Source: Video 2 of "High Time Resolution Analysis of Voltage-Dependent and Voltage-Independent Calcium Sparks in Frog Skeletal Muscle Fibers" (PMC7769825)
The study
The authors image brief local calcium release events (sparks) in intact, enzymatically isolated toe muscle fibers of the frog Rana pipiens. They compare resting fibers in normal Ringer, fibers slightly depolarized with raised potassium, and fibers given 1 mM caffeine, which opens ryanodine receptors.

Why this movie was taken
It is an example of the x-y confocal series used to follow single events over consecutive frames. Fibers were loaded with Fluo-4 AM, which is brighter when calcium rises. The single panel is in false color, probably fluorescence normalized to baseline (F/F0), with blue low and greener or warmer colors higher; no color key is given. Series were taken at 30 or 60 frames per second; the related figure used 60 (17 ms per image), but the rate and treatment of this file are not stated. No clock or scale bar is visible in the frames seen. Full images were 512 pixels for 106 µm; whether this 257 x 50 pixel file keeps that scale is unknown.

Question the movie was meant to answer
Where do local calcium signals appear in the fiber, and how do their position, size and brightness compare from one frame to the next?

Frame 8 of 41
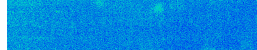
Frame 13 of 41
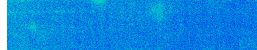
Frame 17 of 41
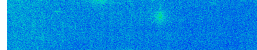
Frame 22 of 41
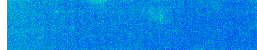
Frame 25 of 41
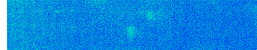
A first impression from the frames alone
Unbroken relay alternating between two Z-lines while creeping deeper into the fiber. Seen: the notes treat these as separate events, but in the frames shown calcium stays raised somewhere in this region from frame 6 on. Release starts near the edge on one Z-line (frames 6-13), moves deeper on that Z-line (14-22), crosses one sarcomere (22-25), extends deeper there (27-33), then crosses back to the first Z-line deeper still (31-36). The leading position shifts inward by roughly 3 µm in about 23 intervals at the published scale, i.e. about 8 µm/s at 60 frames/s or 4 at 30. The inward part comes mostly in frames 9-17 and 27-32, with little during the first crossing. From frame 6 onward, no earlier position clearly regains its brightness. Established: a spark normally ends in milliseconds, and released calcium can activate ryanodine receptors. Inference: this may be one slow, saltatory event in which each cluster fires and then stays refractory or locally depleted, so activity can only move to fresh neighbours. Chance firing in an excitable hotspot, or an out-of-focus source, remains possible.

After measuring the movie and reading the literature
Calcium sparks appear in turn at neighbouring sites
In one strip of frog muscle, four calcium sparks lit up in turn at neighbouring spots on two adjacent Z-lines, like the authors' own "travelling sparks", but in this movie the order is no better than chance, so whether one spark sets off the next is untested.

A calcium spark is a brief release from a cluster of ryanodine receptors. The question was whether one activity crept through this fiber as a relay between two Z-lines.

The test the claim most needs came out against it. In Video 2 a blind onset detector finds chains no longer than shuffled times give (p 0.55-0.97, 15 onsets); a list curated after seeing the chain gives 0.31 against permuted positions and 0.027 against uniform ones.

The sequence itself is there: four foci in order, two on one Z-line (frames 6-13, 13-22), one on the next (about 25-37), one back on the first (31-36). Steps are 1.7, 2.1 and 2.7 µm, 2.9 µm net down the image. Signal stays above the null from frame 6, barely so at frames 23-24. Fixed, separately timed foci argue against drift or one defocused source.

Several details of the reading fail. The third focus is not fresh: the same spot was fading at frame 1 and is lit again at the start of Video 3. It first spreads both ways along its Z-line, then mainly down. No fiber edge is in view, so 'deeper' is unsupported, and the Video 3 chain runs the other way. The timing is also off. Sparks in Video 1, which looks like the authors' 30 FPS caffeine series, keep 3-4% of their brightness one frame later; strip sparks keep 91-93%, and 25-31% after ten frames. Strip frames are therefore probably a few milliseconds or less. At 1.6 ms (inference: 50 lines of a 60 FPS scan) an 8-frame spark lasts 13 ms, compatible with published frog sparks, and the net displacement is about 70 µm/s, not 4-8.

Video 3 offers the only statistical support: three foci along one Z-line, then a hop, beating permuted times at p 0.005-0.05, though its pair counts are weaker (0.03-0.33) and it is the same field. So there are 2 chains in 2 strips of 1 fiber, 1 of them better than chance. Neighbour-to-neighbour calcium-induced release is plausible for some steps (about 50%); the whole four-step chain as one causal event is about 20%. Cause and refractoriness are untested.

The source paper cites these videos as examples of travelling sparks with this explanation and plots hop distances. A later paper of the group argues for sequential activation of neighbouring units. What remains is a detail seen once: several steps, and a crossing to the next Z-line and back.

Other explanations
1. Independent sparks in a busy field, about 45% for the whole Video 2 chain. For: all Video 2 permutation tests (p 0.31-0.97); the paper's Poisson counts and near-linear spacing (Figs 5, 6; Supp. Fig. 8). Against: Video 3 chain p 0.01-0.05.
2. Recurring excitable spot without ordered relay, about 25%, overlapping with 1. For: (142,15) is lit at Video 2 frame 1, again at 25-37, and at the start of Video 3. Against: the paper reports no hot spots.
3. The reader's refractory/depletion-driven single event, about 7%. For: no used chain site refires in frames 6-41. Against: S3's spot was active at frame 1 and fired at full size by frame 29; S3 first spreads both ways; four foci in a short window cannot show refractoriness.
4. One out-of-focus source, below 5%. Against: compact, separately timed foci.
5. Drift, splicing or pure diffusion, below 3%. Against: static pattern registered, no repeated frames, jumps between fixed places.

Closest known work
PMC7769825 (source, opened) is nearest: same movie, same explanation; it measures pairs of consecutive frames only. Left as new: the multi-step order and the crossing to the next Z-line and back, seen once here.
PMC13297114 (2026, same group, passages opened): ultra-fast line scans; sparks rise in steps, read as sequential activation of neighbouring release units; mean durations 10.8 ms (depolarized), 17.3 ms (caffeine). Same mechanism, within a spark and in one dimension.
PMC10205181 (passages opened): rat ventricular myocytes, recurring spark sites and 'triggered saltatory activation' of several RyR2 clusters; heart, within hundreds of nm.
PMC8373864 (abstract seen in search only): honey-bee events, no relay in the abstract.
From memory, not found or opened: Brum 2000 fast 2D imaging of extended frog spark sources; Zhou and colleagues on concerted versus sequential activation.

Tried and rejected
A percentile-over-time baseline hid the frame-1 spot at the S3 site; replaced by a row-and-column background. First automatic linking: longest chain 2 in both movies, no better than chance (Video 2 p 0.94-0.998; Video 3 p 0.15-0.67); it merges S4 into S3. Curated lists with 15 settings: Video 2 p 0.31/0.027, Video 3 p 0.012/0.002. Because curation followed sight of the chain, a blind onset detector was run: Video 2 negative at every setting, Video 3 chain positive. Its control is imperfect: 11 and 4 equally large falls against 15 and 9 onsets at 6 sd, as expected since sparks also decay. It found S1, S2 and S4, and placed S3 as two onsets at its flanks, which led to the edge measurement. The first Video 1 persistence count was noise-dominated and redone. Template-matching the strip in Video 1 (r 0.39) is dominated by Z-lines and not used. Whether Video 3 directly continues Video 2 is unsettled.

